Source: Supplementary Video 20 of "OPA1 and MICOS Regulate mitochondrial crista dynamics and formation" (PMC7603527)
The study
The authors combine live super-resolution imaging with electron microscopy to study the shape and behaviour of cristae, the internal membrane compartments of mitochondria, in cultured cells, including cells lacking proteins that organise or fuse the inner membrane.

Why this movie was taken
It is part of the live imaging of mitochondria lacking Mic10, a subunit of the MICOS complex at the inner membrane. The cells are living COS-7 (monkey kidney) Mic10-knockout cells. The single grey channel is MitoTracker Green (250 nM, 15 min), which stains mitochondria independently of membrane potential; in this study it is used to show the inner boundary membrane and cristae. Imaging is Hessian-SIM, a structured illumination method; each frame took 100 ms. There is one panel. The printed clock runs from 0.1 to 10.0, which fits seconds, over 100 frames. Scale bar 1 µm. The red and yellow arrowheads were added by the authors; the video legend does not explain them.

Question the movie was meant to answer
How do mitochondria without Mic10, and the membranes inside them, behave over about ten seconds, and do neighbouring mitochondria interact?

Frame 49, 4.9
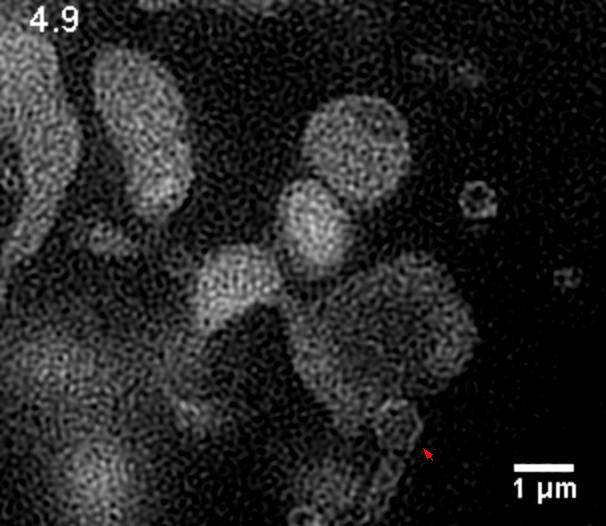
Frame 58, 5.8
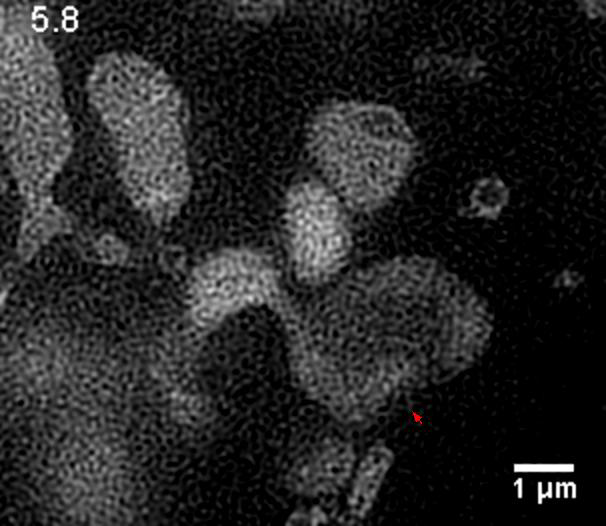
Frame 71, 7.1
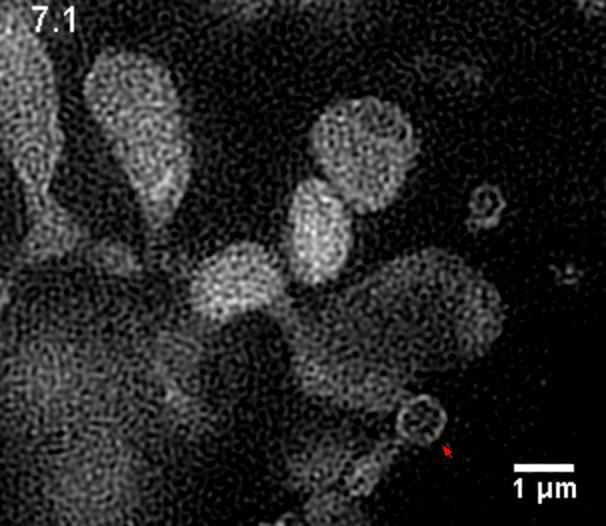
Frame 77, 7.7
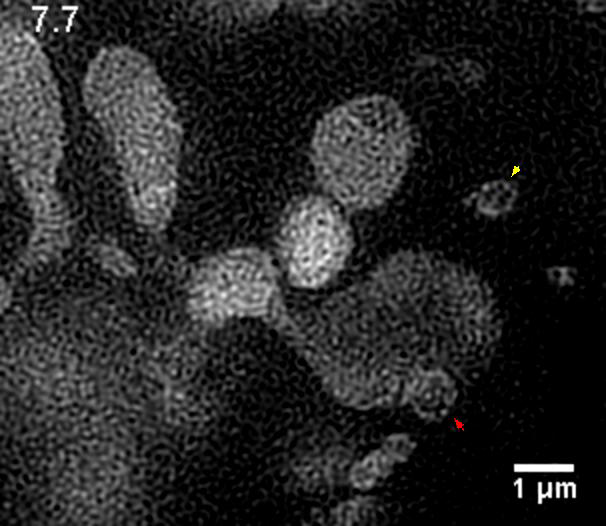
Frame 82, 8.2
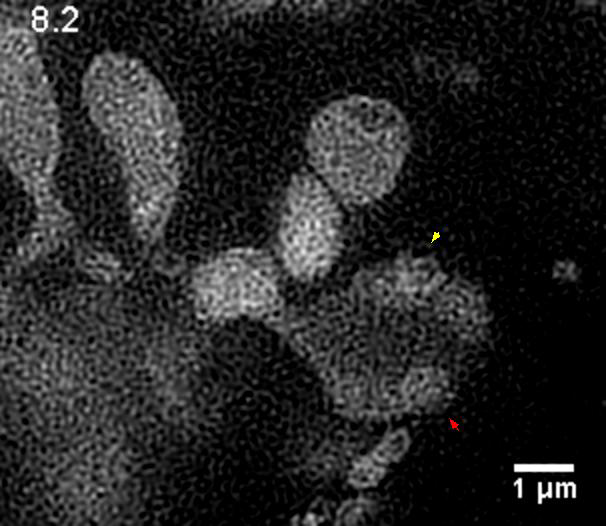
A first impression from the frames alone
A small hollow body repeatedly loses and regains its rim on a large mitochondrion, then stays as a round compartment inside its profile. Seen: the docked ring loses its rim by about 5.3 and leaves a stained patch on the edge. It is a sharp closed ring again at 6.6-6.8, about 0.75 µm wide as before. It fades at 7.4, is nearly complete at 7.7, and fades again at 8.2-8.6. From 9.1 to 10.0 it is readable within the larger outline. Inference: a rim that survives several apparent mergers argues against complete fusion. Possible explanations are sliding over or under, indentation or engulfment into a soft partner, or outer-membrane fusion with an unfused inner compartment. The last would be a direct way to make a closed internal compartment in a mitochondrion, but the movie does not show it.

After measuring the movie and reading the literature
Ring vanishes, returns, then appears inside larger mitochondrion
In one movie, one small ring-shaped mitochondrion fades against a larger one, is seen whole beside it about a second later, and ends within the larger outline; this may be one body sliding over or under the other, but the movie has no depth information to tell.

The tests that would settle this (an axial stack, an outer-membrane label, a matrix marker in one partner) cannot be run on a single-plane, single-dye movie. What follows separates what is seen from what is inferred.

Seen, in one body in one movie: the ring at the red arrowhead loses and regains its rim. A rim filter gives 34.5 when docked (3.6-4.6 s) and 11.2 at 5.3-6.2 s, about the level of ring-free host texture. It is 43-56 at 6.6-7.1 s with the same 0.72 µm diameter, and falls to 12 at 8.3-9.0 s. It ends as a round body within the host outline at 27-31. While the rim is lost, the edge patch is brighter (61 against 50) and falls again when the ring is out, though a neighbouring band also rose by 7 and stayed up. Identity across the gap is inferred.

Inferred: if it is the same body, its first contact was not stable fusion. Axial overlap is the likeliest account. The rim away from the host fades early, ring strength varies twofold without overlap, and overlapped brightness of 78-88 is nearer a sum (97) than replacement (53).

Several results go against overlap, or against extending it. The free upper ring kept its rim for 80 frames, so focus drift is not general. Long losses occur only at the host. Partial overlap at f75-78 gave less than a sum. The second small body reached the host at 1.1 µm per frame but then slowed near the edge for about 0.4 s, leaving room for docking. Neither that body nor the one in Video 21 came out again (0 of 2). Indentation and outer-membrane fusion with an unfused inner sphere therefore remain open.

The source paper uses this event: Figure 7D, the text and model 6F present it as entry forming a spherical crista. By frame matching, the panel begins at about 6.9 s, after the first loss and return. The reader's most interesting reading is thus the authors' own, and the omitted seconds are the only new part: the same appearance had reversed once. That weakens Figure 7D's red-arrow body as proof; it does not bear on the FIB-SEM spheres, which come from other cell lines.

The nearest independent paper opened finds onion forms rare in Mic10-null HeLa cells and tied to the boundary membrane by stalks. No report of reversible entry was found in the searches made.

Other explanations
1. Indentation or engulfment without fusion, the small body keeping both membranes: about 20%. For: notch in host edge while docked, reversibility. Against: no double contour resolved; host bulging not testable because the edge mask failed.
2. Outer-membrane fusion with an unfused inner sphere at the last entry (paper's model): about 20%. For: ring persists f91-100; Fig 6 FIB-SEM spheres and tethers; yellow body's slowing at the edge; Video 21 body stays about 50 s. Against: the same appearance reversed once in this body; membrane identity untested.
3. Complete fusion with content mixing: about 2%; against: same-size rim visible at the end.
4. Noise, motion blur, or a different body appearing at f63-65: about 3%. Scores of 27-56 exceed the null; speed and score correlate at +0.22, not negatively. A swap of bodies is not formally excluded.

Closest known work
Nearest, opened: PMC7603527 (source). Same movie and event, read as entry forming a spherical crista. Left as new: only the unreported earlier loss and return of 1 body, and the caution that follows.
PMC7361284 (opened, passages): onion forms rare in Mic10-KO HeLa, outer crista joined to the boundary membrane by stalks; septa in OPA1-depleted cells. Fixed EM; no body entering another.
PMC4247758 (opened): mitochondrial spheroids, ring or cup forms under CCCP needing mitofusins; remodelling of a mitochondrion, not entry of a second.
Search abstracts only: PMC3359327 (fusion followed by fission, 'kiss and run'), PMC3981180 (contiguous mitochondria without matrix protein exchange), PMC5762872 (indented spheroids).
No paper on reversible entry found in the searches made; this is a limited search of titles and abstracts.

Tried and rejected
Free tracking near the arrowhead locked on host texture in f53-62 and about f82-90. Host integrated intensity unusable: the mask takes in other bodies. Edge-position map corrupted when ring or rod joins the mask. Excess brightness of the yellow body rose from 29,000-41,000 free to 41,000-88,000 in the host, not conserved, contaminated by the bright host rim. Motion blur: not supported by speed correlation. My earlier statement that the yellow body crosses with no pause was wrong: its positions show slowing after f82. Searches on engulfment and on false fusion by overlap found nothing closer.

